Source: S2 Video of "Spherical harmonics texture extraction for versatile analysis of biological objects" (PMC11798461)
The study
The authors present an image-analysis method that measures how fluorescence is distributed by angle around an object's centre, and at what angular scale it varies. They test it on fly embryos, worm germline nuclei and, in 2D, cultured cells.

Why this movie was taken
It is the 2D example. A human HT1080 fibrosarcoma cell carries an optogenetic system: a membrane anchor (mVenus-iLID-CAAX) designed to bind TIAM-tagRFP-SSPB under 470 nm light. TIAM is an activator of Rac1, a regulator of actin. Live epifluorescence, inverted grey (darker is brighter signal): A, TIAM; B, CAAX; C, actin (SiR-actin probe). The blue area on the cell is the illuminated region. D: normalized intensity by angle for TIAM (orange), CAAX (blue) and actin (green); the blue wedge appears to mark the illuminated direction. E: contribution to variance per angular wavelength, same colours. Images every 15 s; printed clock from -12.5 to 17.25 min, with illumination starting at 0. Scale bar 10 µm.

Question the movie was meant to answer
How are TIAM, CAAX and actin distributed around the cell before and during local illumination, and does this relate to the illuminated region?

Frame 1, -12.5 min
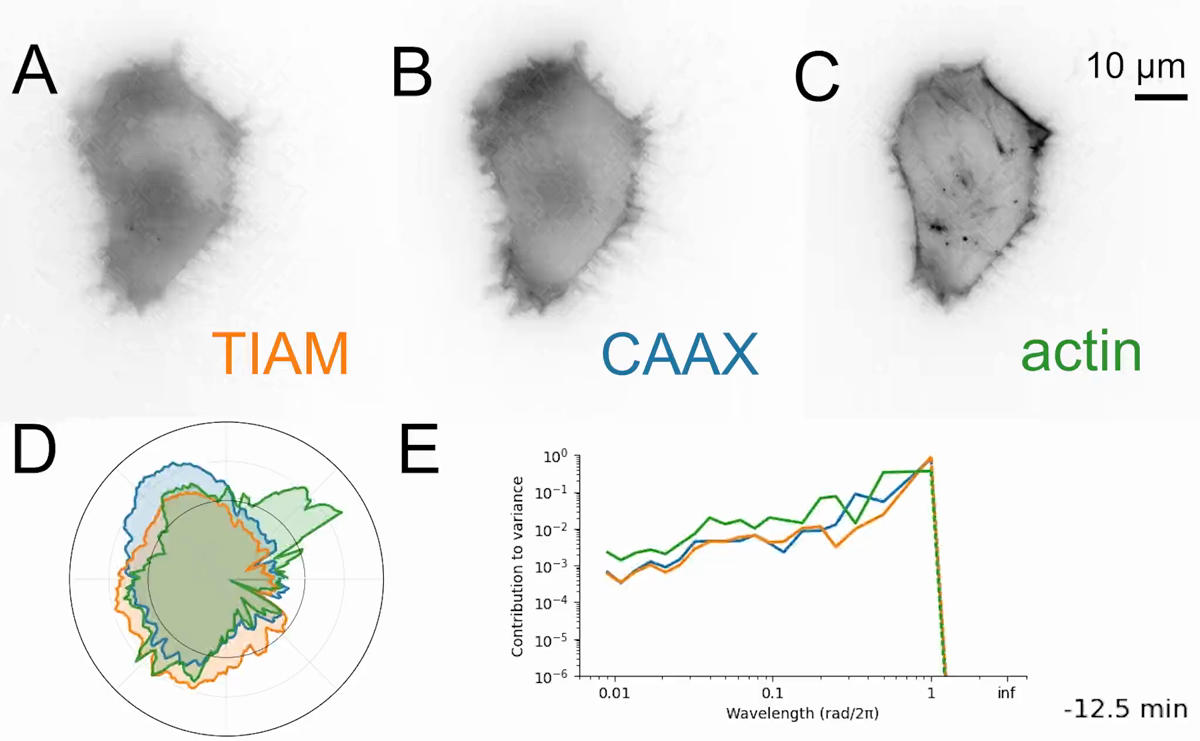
This HT1080 cell is resting before any light is given, with its signalling switch open and its actin already uneven. The membrane anchor carries iLID, which under blue light exposes a site that binds SSPB. TIAM-SSPB should then be captured from the cytosol at lit membrane, where it loads Rac1 with GTP. In other cells, active Rac1 drives branched actin assembly through WAVE and Arp2/3, pushing out a lamellipodium. The experiment asks whether local recruitment redistributes TIAM and then actin toward the light.

For now TIAM is diffuse through the cell body, as expected of a mostly cytosolic protein. It is densest beside a pale oval, probably the nucleus excluding it; CAAX is also denser there, so thick perinuclear cytoplasm and internal membrane probably add signal. CAAX marks the cell outline and its many fine spikes, probably filopodia or retraction fibres, and is richest at one side of the broad end, perhaps where membrane is ruffled or folded. Actin forms a thick cortical bundle on the other side of that end, running to a pointed corner, plus thin internal fibres and puncta toward the tapered end.

The angular profiles thus differ in direction: CAAX leans toward the ruffled side of the broad end, TIAM toward the tapered end and the flank leading to it, and actin toward its corner bundle. TIAM and CAAX vary mainly as one broad, whole-cell asymmetry, while actin has more finer-scale variation, fitting its bundles. Any light response must be judged against this existing asymmetry.

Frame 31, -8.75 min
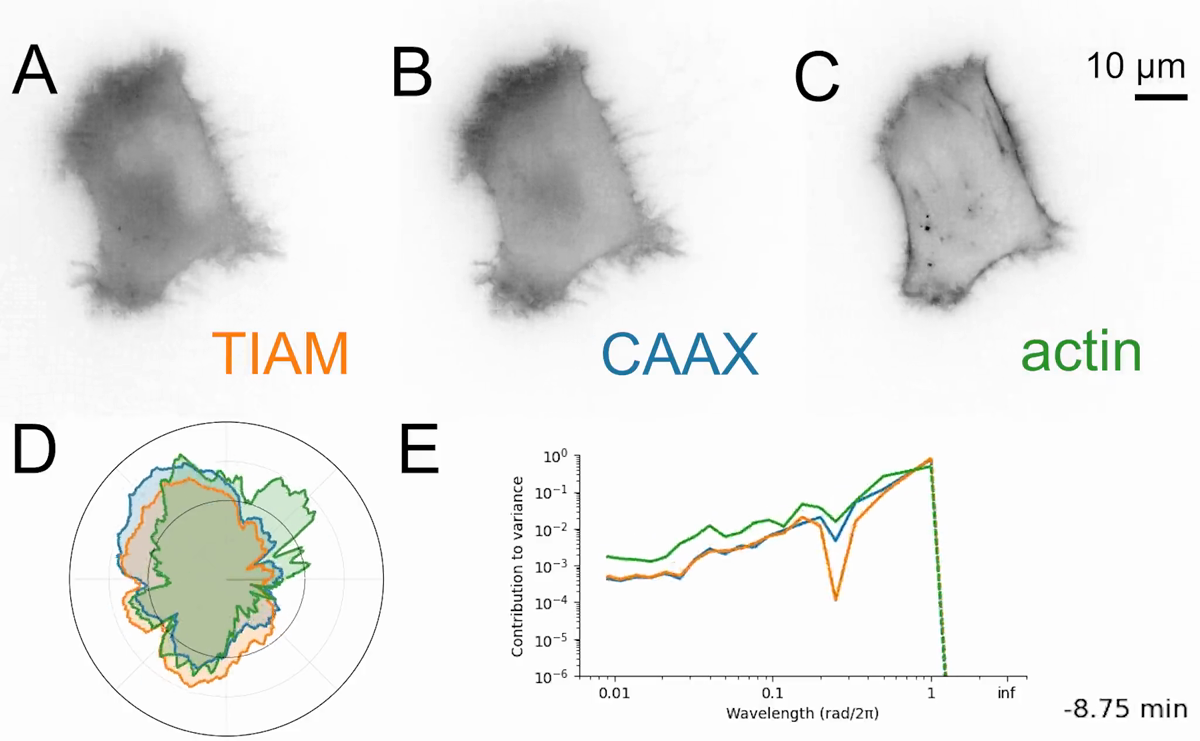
The cell is remodelling itself without any applied light: it gives up one corner, pushes out elsewhere, and carries its actin asymmetry along. The pointed corner pulled in mainly between about -11 and -10 min, and its curved cortical bundle straightened along a flattened side. This suggests that adhesion there let go while the bundle stayed under tension, probably from myosin II. Spikes left outside that side are likely retraction fibres. Meanwhile a new spiky corner extends farther down the same side, the margin between it and the tapered end turns concave, as edges do when pulled between adhesions, and the opposite side of the broad end advances.

Actin's lobe at the old corner shrinks as the advancing side gains weight. TIAM rises there too, nearing CAAX's profile; thicker or folded membrane could raise both, though mVenus excitation might also weakly activate iLID. This spontaneous drift, over just four minutes, is the baseline any light response must exceed.

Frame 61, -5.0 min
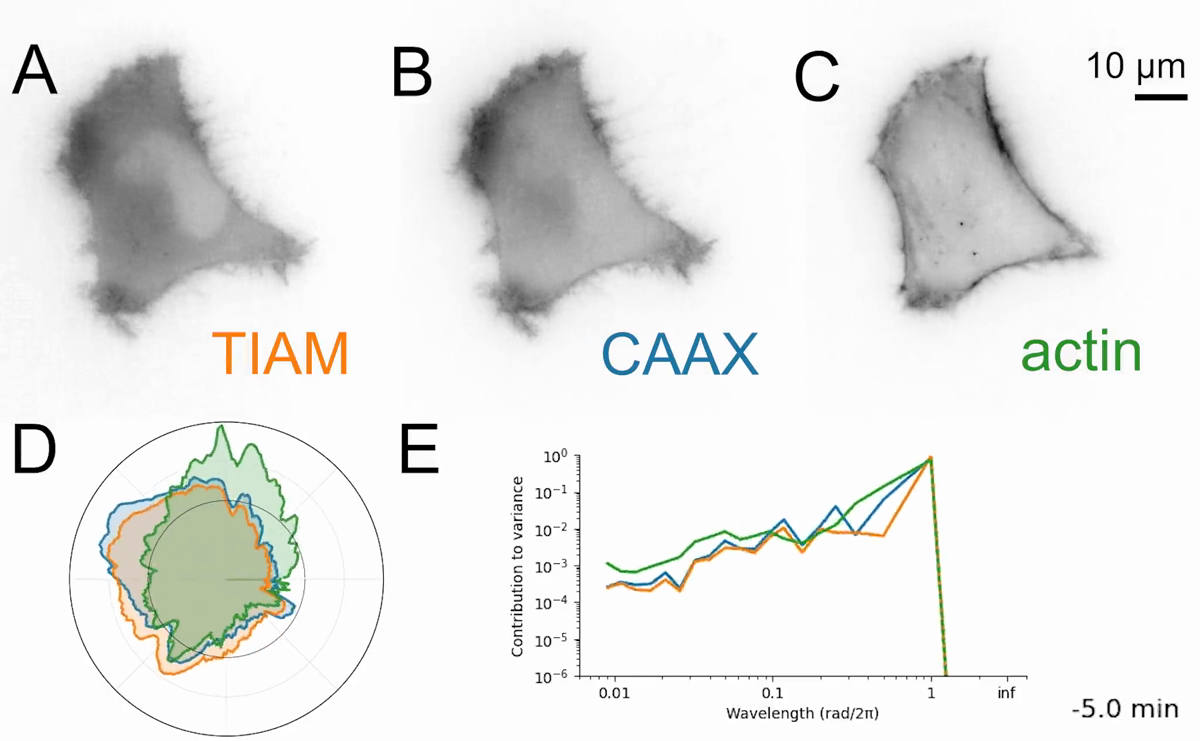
The cell continues to polarise without applied light, stretching into a three-cornered shape as it extends the new corner. Thin, spiky membrane reached outward first, by about -7.5 min, and the actin-bounded cell body then filled in behind it. The long flank bowed inward as its cortical actin thickened into a cable and the parallel internal fibres faded. This fits an edge contracting between adhesions, probably with myosin II, though neither is labelled.

CAAX and TIAM narrowed from along the advancing margin to one compact patch, evident in CAAX by -7 min. Their similarity favours local membrane folding or thickness over selective TIAM capture. Actin now peaks toward the long-flank cable, partly because the cell's centre shifted toward the new corner, and one broad asymmetry dominates all three signals.

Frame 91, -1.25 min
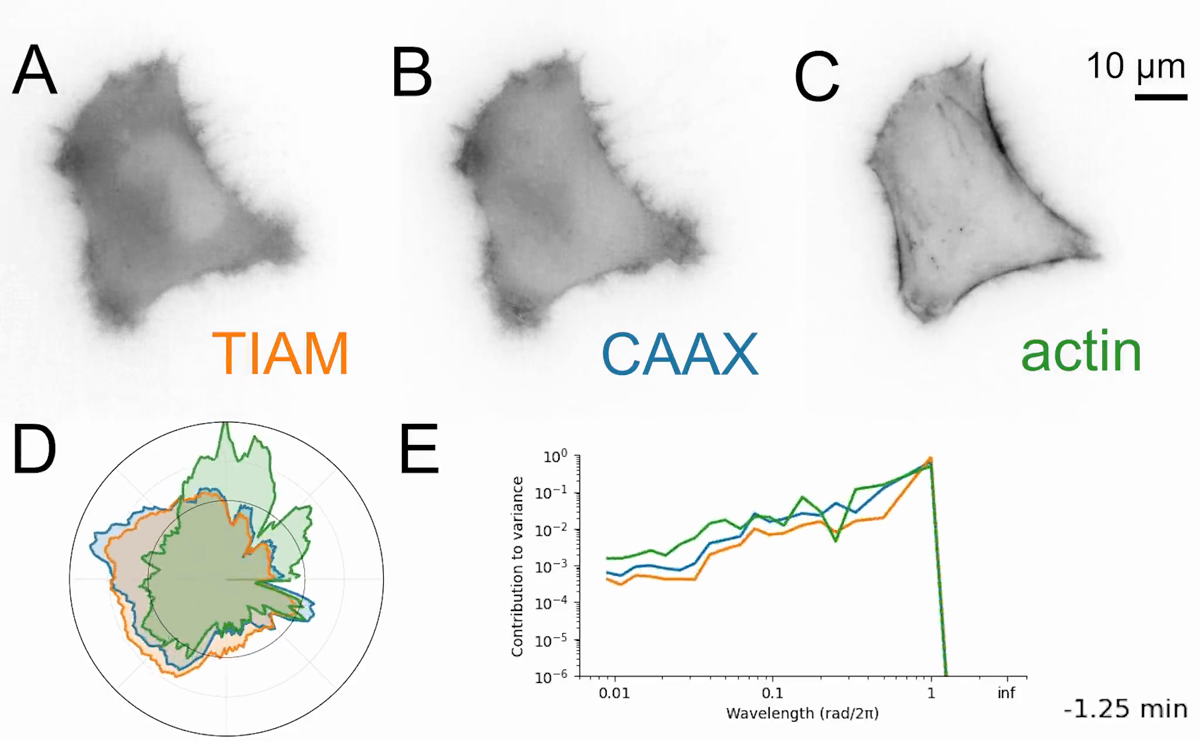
The cell has largely stopped extending and is settling into a tensed, cornered shape, still before any applied light. The newest corner stays put while CAAX builds up in its blunt, broadened tip, and the actin-bounded body fills in a few micrometres toward the tapered end. Actin strengthens along the concave margin between these two corners and, late in the interval, along the flank below the CAAX-rich corner, while fine fibres reappear inside, parallel to the long flank. The cell is probably loading its corner adhesions through contractile, myosin-bearing cables, though neither myosin nor adhesions are labelled.

The CAAX patch shrinks into the corner and pales, with TIAM following, as expected if a ruffle or fold is flattening; selective TIAM capture remains unsupported.

Actin's profile splits into separate lobes and its finer-scale variance rises, weakening its single broad asymmetry. TIAM stays dominated by one. Just before illumination, then, the cell's outline is steadier, but its actin is still reorganising.

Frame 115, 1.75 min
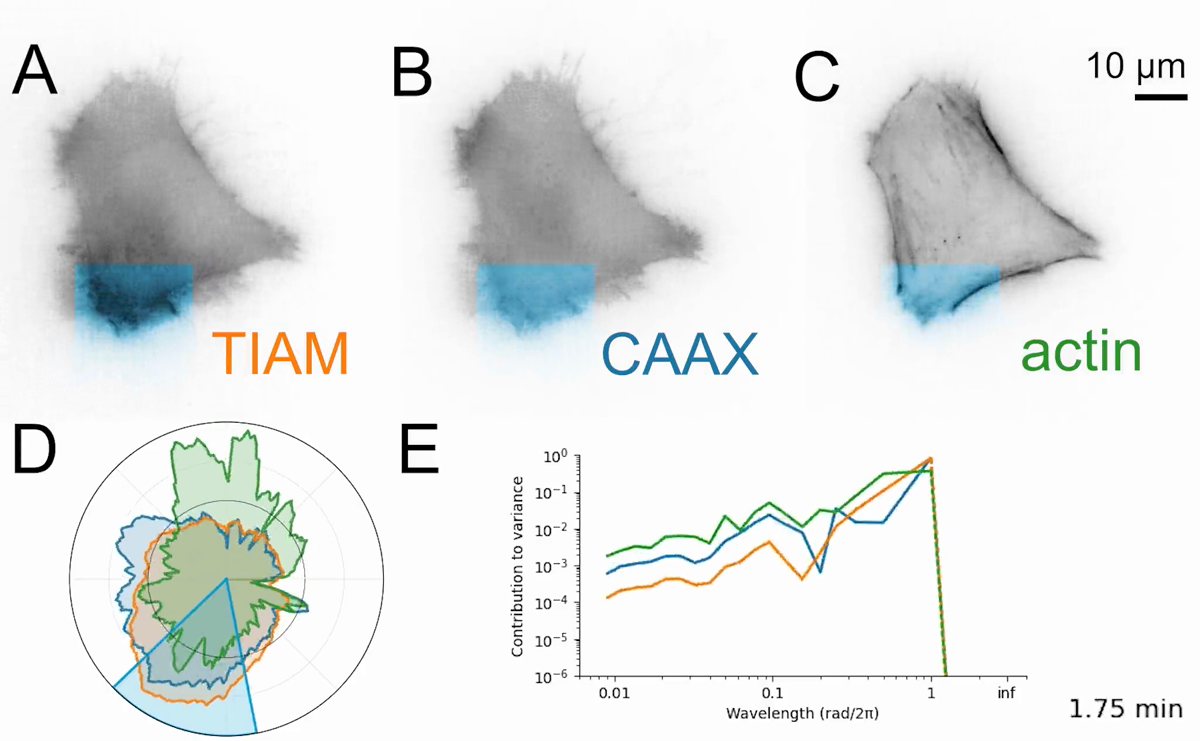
Light has now closed the optogenetic switch: the cell concentrates TIAM at its lit corner and spreads membrane on both sides of it. TIAM jumps there in the frame at -0.25 min, with almost no change in CAAX and a slight fall elsewhere, so capture probably began within one image interval of the printed zero. Such speed is plausible, since iLID recruitment elsewhere is half complete in about 5 s (PMC10393062). TIAM then builds again after about 1.25 min. Meanwhile CAAX at the corner's tip falls for the first minute, and TIAM leaves the old CAAX-rich corner and blurs the nuclear outline. This opposition supports selective capture from the cytosol, and speaks against bleed-through at this stage.

Thin, TIAM-bearing membrane spreads from the outer side of the corner, densest at 1.25 to 1.5 min, and from about 0.75 min on the other side, beyond the concave actin cable and partly outside the lit box. In PC-3 cells, directly photoactivated Rac1 raises a lamellipodium after 1 to 4 min (PMC4029798); these sheets are probably the same, though Rac1 is not reported. The cable fades near the corner's tip, and actin shows no clear net gain there, still peaking on the opposite side.

The far corner starts to retract over the same interval, by about 3 µm, leaving spikes. This could be coupled to the new front or spontaneous.

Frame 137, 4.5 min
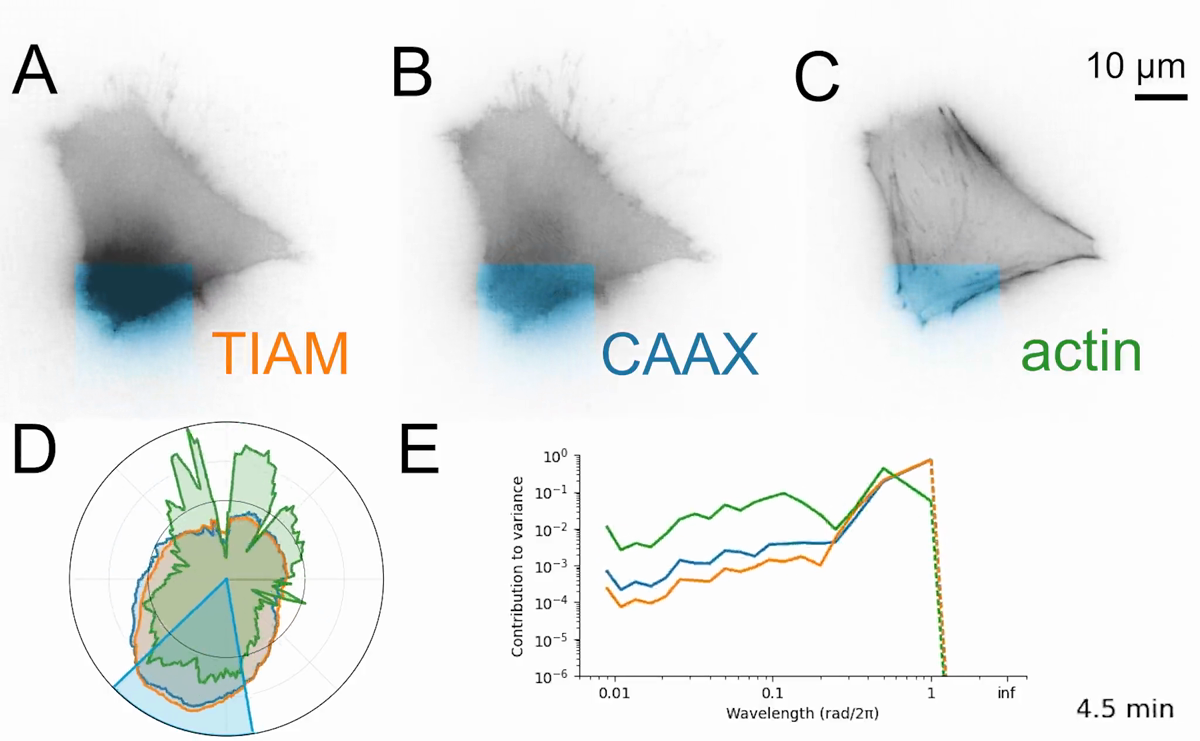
The cell keeps loading TIAM at its lit side, but its outline changes mostly by pulling in the far end. That end, which had just begun to yield, retreats another 5 to 8 µm, and the long flank follows, leaving retraction fibres. Elsewhere, local TIAM1 or Rac activation raised RhoA activity and myosin at the opposite side of the cell within the same response (PMC13279283). That would fit, but neither is labelled here.

TIAM in the lit core darkens quickly until about 2.5 min, when the display saturates, so later loading can be judged only outside the core. There TIAM extends as a graded halo into unlit cytoplasm, probably because activated anchors and their bound TIAM diffuse through the membrane before iLID reverts (half-time about 20 s in other cells, PMC10393062), with some help from scattered light.

The thin sheet beside the corner narrows to spikes from about 2.5 to 3.5 min and is nearly gone by 4 min, so that spreading was transient. The lit edge makes no clear advance.

CAAX now rises at the lit side and follows TIAM's angular profile, its old corner patch having faded. Thicker or ruffled membrane could explain this; bleed-through may add to it now that TIAM is so dense, although CAAX did not rise with TIAM's first increase.

Actin does not join them: its cables persist along the flanks and reinforce the margin toward the lit corner. Its profile becomes mainly two-lobed, suggesting that tension-bearing bundles still dominate over new lamellipodial actin.

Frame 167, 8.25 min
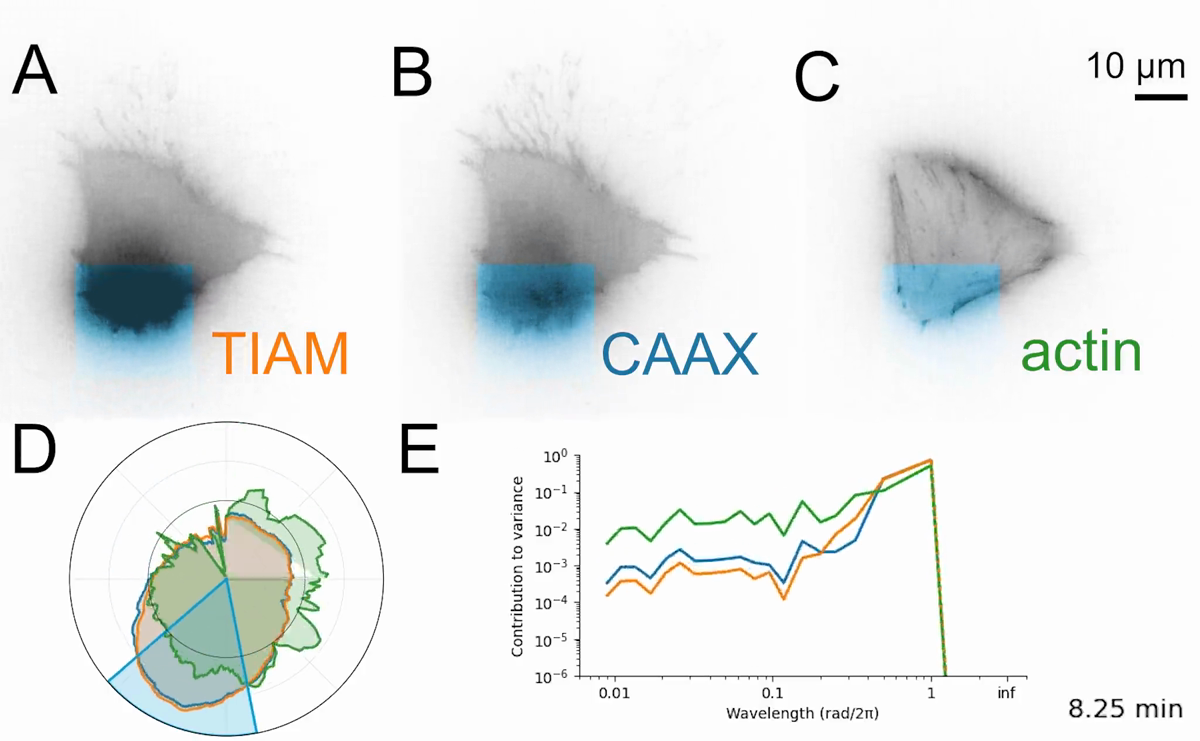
The cell now polarises mainly by pulling in its unlit sides while its TIAM-rich side holds its ground. The far end shortens progressively from 4.5 min, trailing long retraction fibres, and the tapered tip and the opposite far corner give way abruptly only after about 7.5 min. Adhesions there probably failed under myosin-driven tension, though neither is labelled. Rac1 at the lit side might stabilise attachment there while Rho-driven contraction prevails elsewhere, but this cell also retracted corners before light.

The lit margin stays dense in TIAM and becomes blunter and rounder, with small ruffle-like projections that come and go, such as one beside it at 7 min, but no clear net advance. CAAX still follows TIAM and gathers in patches there, fitting folded membrane.

Actin's flank cables shorten and weaken as their anchoring corners collapse. Its two-lobed profile gives way to one broad asymmetry, now sharing TIAM's angular scale but weighted away from the light, toward the retracting margins.

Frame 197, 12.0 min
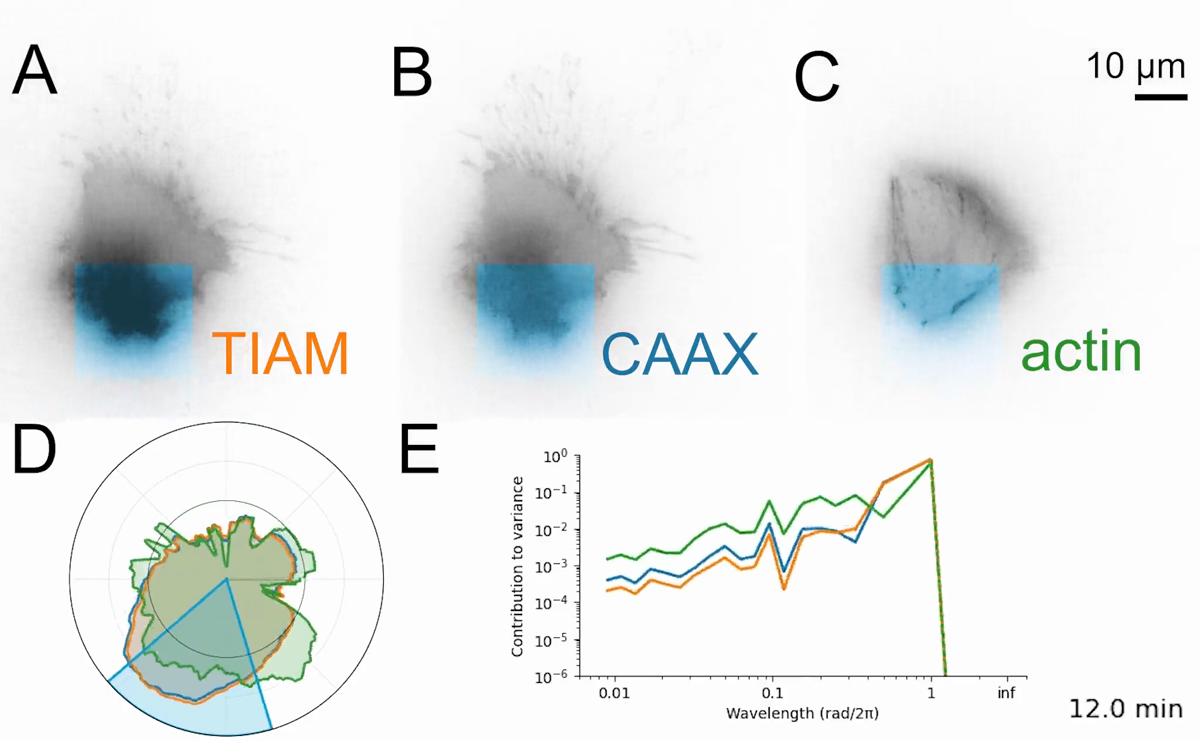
The cell is condensing toward its TIAM-rich side, because its unlit margins keep pulling in while the lit side stays attached, ruffles and creeps forward. The tapered tip shortens by about 7 µm, close to 2 µm/min, leaving long retraction fibres, and the far margin follows more slowly, by 2 to 3 µm. The tip's pointed actin apex rounds into a thick curved bundle, as expected when an anchoring adhesion yields and a contractile arc shortens, though myosin and adhesions remain unlabelled.

The lit edge changes form repeatedly: toothed at 9.75 min, drawn to a single point at 10.25, then scalloped and lobed again after 11 min. Its net gain is only about 2 to 3 µm. CAAX's dense patch there disperses by about 10 min, so membrane folds may be flattening into these lobes. In PC-3 cells, continued Rac1 photoactivation likewise turns extension into ruffling (PMC4029798), so Rac1-driven ruffling is plausible.

TIAM and CAAX keep their broad bias toward the light but gain intermediate-scale variation. All three profiles develop a notch at the retracting tip, suggesting shape contributes. Actin's weight shifts toward the lit half and its adjacent flank, weakening the earlier contrast, but without obvious new actin at the lit edge, bundle repositioning during retraction may explain this.

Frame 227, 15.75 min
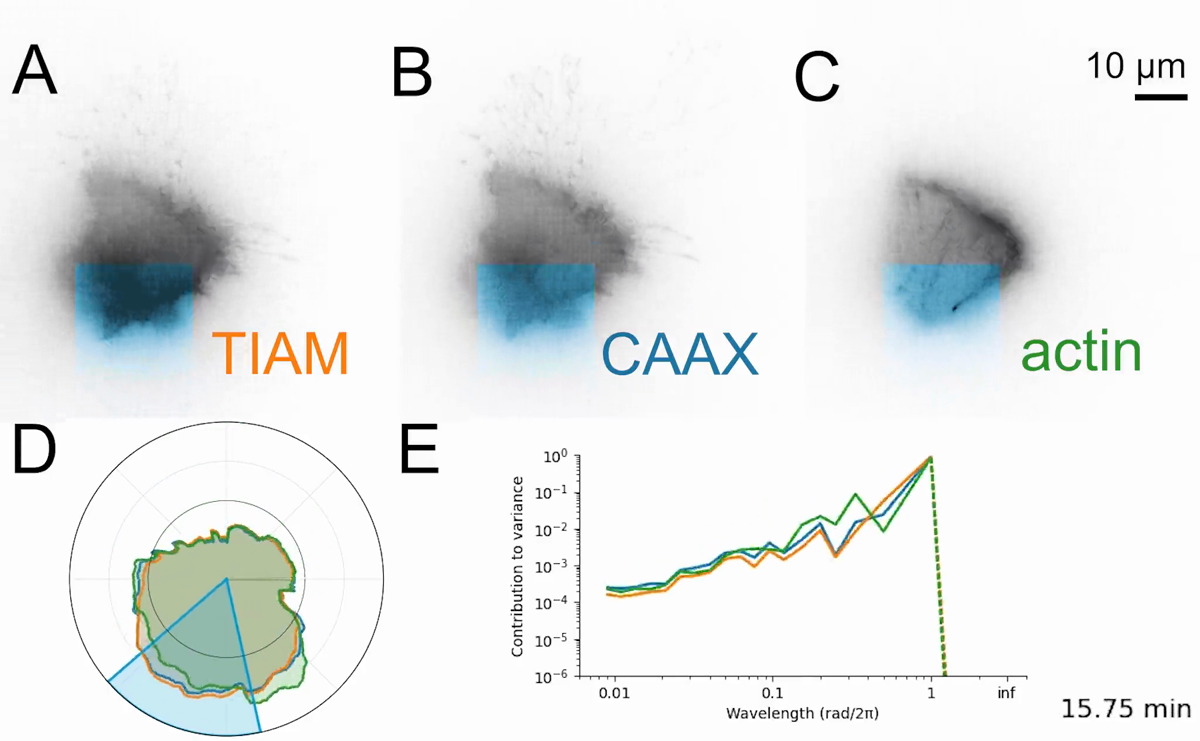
The cell first gathers its actin as well as its TIAM at the lit side, then gives up much of that contrast as its unlit tip thickens. From about 12.5 min actin rises along the lit margin, lining it as a continuous arc by 13.75 to 14.25 min at roughly one and a half times its earlier signal. CAAX rises there too, while all three signals fall at the tip and the far margin retreats about 3 µm more. The three angular profiles therefore nearly coincide, all biased toward the light, and actin's finer-scale variance drops several-fold. Rac1-driven actin could contribute, but the shared rise suggests that the body is rounding up and thickening at the lit side; blurred bundles elsewhere suggest that focus also changes.

The arrangement lasts only a minute or two. A short projection carrying TIAM and CAAX appears beyond the lit edge at 15.0 min but is gone by 15.75, and the lit margin itself falls back by about 3 µm. Meanwhile the far margin stops retracting and moves outward by 2 to 3 µm, and the flank between it and the tip straightens.

From about 15 min the tip fills with all three signals, actin most steeply, as a strong band around it. The common rise points to thickening, while actin's excess fits added cortical filaments, probably with renewed myosin-driven contraction. Over the same minute the arc of actin at the lit margin fades. TIAM stays enriched in the light, with its halo still strong, but its lobe broadens.

